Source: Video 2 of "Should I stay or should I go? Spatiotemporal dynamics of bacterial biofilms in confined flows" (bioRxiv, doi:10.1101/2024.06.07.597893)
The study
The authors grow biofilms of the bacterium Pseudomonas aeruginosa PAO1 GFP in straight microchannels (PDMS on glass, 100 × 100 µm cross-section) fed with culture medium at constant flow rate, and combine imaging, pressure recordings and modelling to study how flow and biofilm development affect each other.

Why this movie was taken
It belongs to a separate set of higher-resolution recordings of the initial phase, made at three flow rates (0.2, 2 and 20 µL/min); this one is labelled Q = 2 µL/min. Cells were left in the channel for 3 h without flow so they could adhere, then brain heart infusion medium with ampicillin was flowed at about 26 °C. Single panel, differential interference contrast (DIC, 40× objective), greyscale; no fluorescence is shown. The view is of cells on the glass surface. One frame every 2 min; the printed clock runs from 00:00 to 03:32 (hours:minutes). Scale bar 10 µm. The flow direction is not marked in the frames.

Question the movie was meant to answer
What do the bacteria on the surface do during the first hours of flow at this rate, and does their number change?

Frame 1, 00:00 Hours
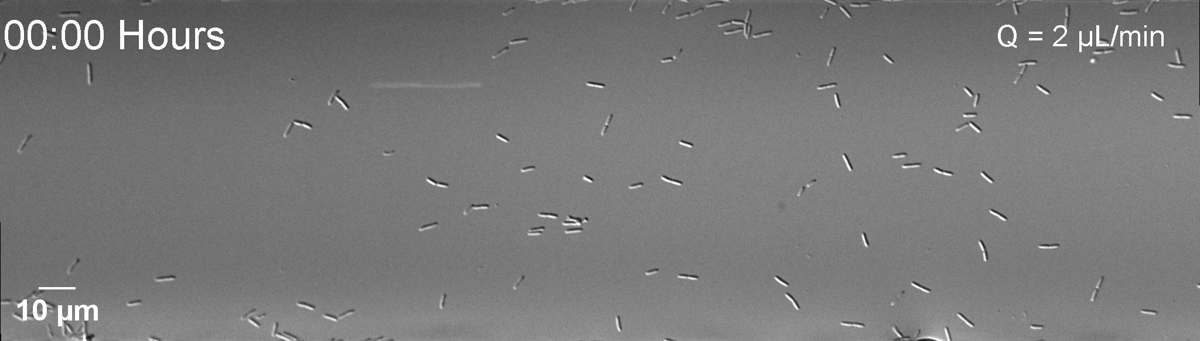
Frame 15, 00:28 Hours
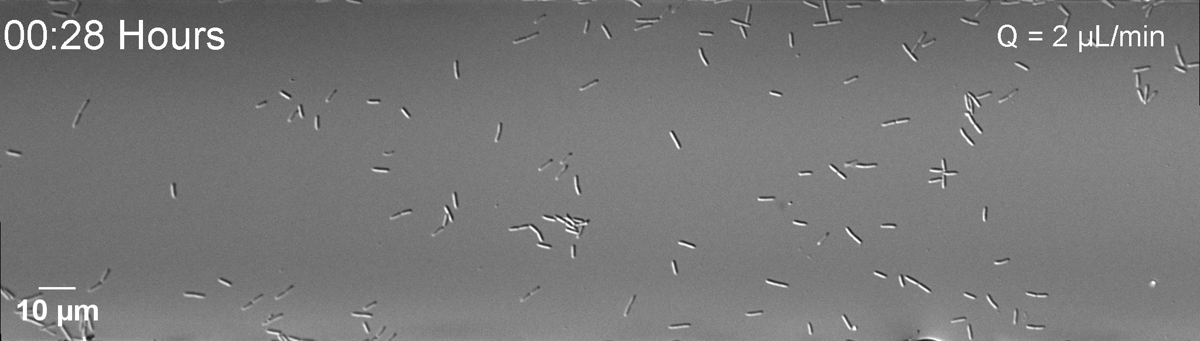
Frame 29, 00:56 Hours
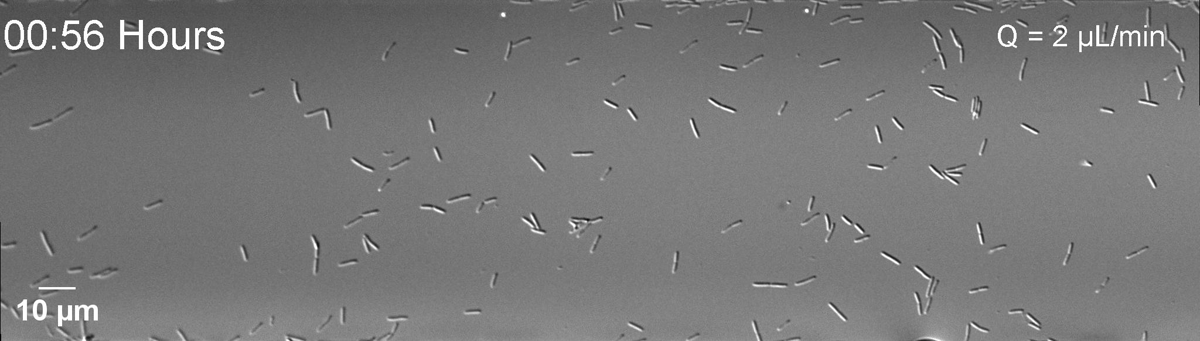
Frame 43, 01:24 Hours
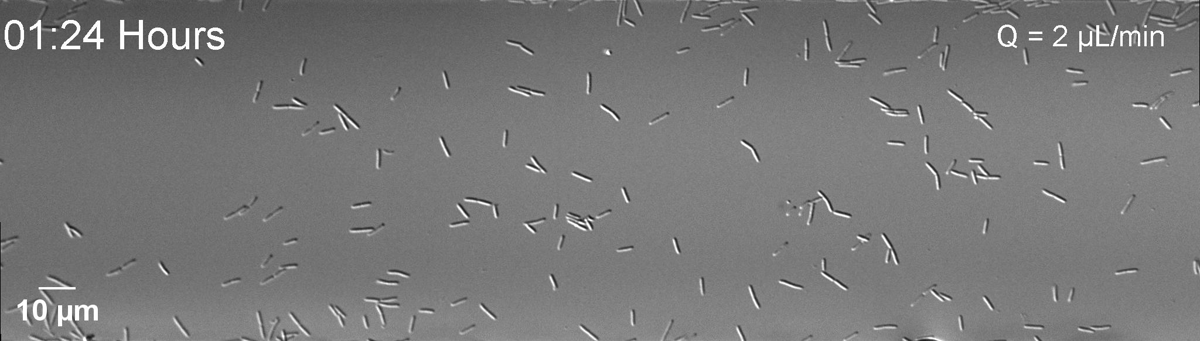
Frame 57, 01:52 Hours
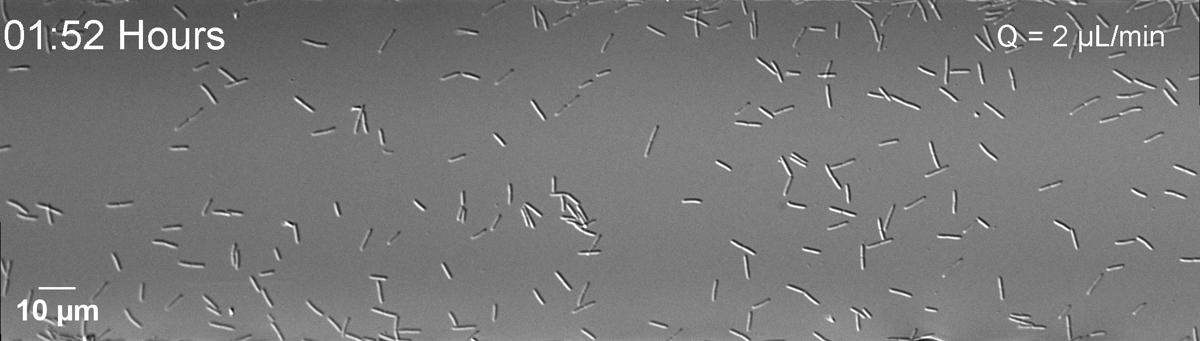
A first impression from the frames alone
Upright cells creep toward the crowded end, opposite to blurred tails and early flat crawling. Seen: an end-on or steeply tilted cell in the close-up occupies successive positions from 02:42 to 02:54, moving about 8 µm toward the crowded end at roughly 0.7 µm/min. Identity is inferred from similar small steps. The notes record an early upright cell creeping about 7 µm the same way, while flat rods then moved toward the sparse end. Established: P. aeruginosa can move upstream under shear using polar type IV pili, and can walk upright. Inference: if tails trail downstream, posture may set direction: pole-held cells climb upstream while flat cells early on drift or crawl downstream. At least one other end-on cell (about 00:24-00:36) shows little net travel, so this is not universal.

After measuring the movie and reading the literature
Upright and flat bacteria drift in opposite directions
In one movie of Pseudomonas on glass under flow, 10 of 11 tracked upright cells crept one way, probably upstream, and none crept the other way, while cells lying flat shifted slightly in the opposite direction on average.

What cannot be tested comes first. The clips carry no flow arrow, and there is no flow reversal, no still-fluid control and no mutant. 'Upstream' and any role for pili are therefore inferred.

P. aeruginosa can lie flat or stand on one pole. The first reader saw two standing cells creep toward the crowded right end. Both are there: about 9 µm in 16 min, and 6.4 µm in 22 min. The view does not drift.

I then tracked every detectable cell. In this movie 10 of 11 upright tracks went right and none left (+0.47 µm/min); flat rods in the same frames went slightly left on average (434 left, 305 right, -0.075 µm/min). The upright result held under 18 tracker settings, and image strips support the cells' identities. At 0.2 µL/min the upright bias repeats but is looser (93 of 159 right, 26 left), and flat cells show no bias (179 right, 198 left). So opposite motion by posture is seen in one movie only. At 20 µL/min upright cells are too few to test; flat cells go left (432 vs 230). The flat shift is small, is absent near the channel edges here (168 right, 179 left), and is not confined to early times.

Flow is probably leftward. Fig 5 arrows point left and Fig 2 puts the inlet at right, although these come from other recordings. Cells pivoting about a fixed pole end with the free end left, 105 vs 60 at 2 µL/min and 91 vs 46 at 20, but not at 0.2 (61 vs 52) nor late in either clip. A chain at 20 µL/min lengthens left. Halos lean left at 0.2 µL/min, but only weakly at 2. Rightward flow, with flat cells twitching upstream, keeps about 20%.

If flow is leftward, standing cells walk upstream. Pulling by type IV pili is the likeliest cause from the literature, untested here. The flat shift may only be growth and swinging of free poles.

The source paper uses these clips for cell counts (Fig 4); I found no posture or direction analysis. The nearest paper opened reports vertical cells upstream and horizontal cells downstream in Thermus thermophilus. A P. aeruginosa model explains upstream twitching but cannot reproduce upright walking. What may be new is the posture link in P. aeruginosa; the key earlier Pseudomonas paper could not be opened. Reversed flow, frames every few seconds and a pilus-less strain would settle it.

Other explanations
1. Flow is rightward: upright cells are pushed downstream and flat cells twitch upstream (about 0.2). For: fits textbook upstream twitching and the flat bias at 20 µL/min. Against: Fig 5 arrows, pivot test at 2 and 20, chain, Video 1 halos; none is decisive alone.
2. Artefact of drift, track swaps or DIC shading (about 0.03). Against: fixed marks stay still, flat cells in the same frames do not share the bias, 61 vs 5 isolated steps, no y bias, stable over settings.
3. Flagellum-driven motion of tethered upright cells (about 0.15). Not testable here.
4. The flat-cell shift comes from growth, division and downstream swinging of free poles, not crawling (about 0.5, for the flat half only). Does not explain upright cells.
5. Attraction to the crowded side. Unlikely: Video 1 has the same upright bias without obvious crowding at right (by eye); not measured.

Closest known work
PMC12393216 (opened; Thermus thermophilus, ISME J 2025) is nearest: vertical cells move upstream (17.1 µm/min, type IV pili), horizontal cells downstream (-9.3 µm/min). Same: posture splits direction. Left as new: the same association in P. aeruginosa PAO1, at about 0.2-0.5 µm/min, with flow direction inferred here.
PMC6787227 (opened): model with P. aeruginosa parameters; upstream twitching because flow flips the body about its anchor, best near 0.1 Pa; cannot reproduce upright walking.
PMC12802323 (opened): P. aeruginosa; pili tilt cells at low shear, higher shear pushes them down, consistent with fewer upright cells at higher flow. No direction-by-posture measurement in the passages read.
Shen 2012 could not be opened (id PMC3388222 tried from memory); Gibiansky 2010 and Palalay 2023 seen only as references. Any of these may already report it in P. aeruginosa.

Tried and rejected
Left-right lean of averaged upright spots: confounded by DIC shading and inconsistent (fraction stronger on the left 0.54, 0.56, 0.49 in Video 1; 0.39, 0.52, 0.54 in Video 2), so only the perpendicular axis was used. Streaks of passing cells: no head or tail, not used. Video 4 for flow direction: inconclusive by eye. Video 3 upright detections: 17, several in a crowded clump. Trends with flow rate (upright detections 1746, 165, 17; upright rate 0.17, 0.47 µm/min) rest on one clip per rate and are not claimed as a dose response. An earlier suggestion that upstream spread peaks at intermediate flow is dropped as untested.

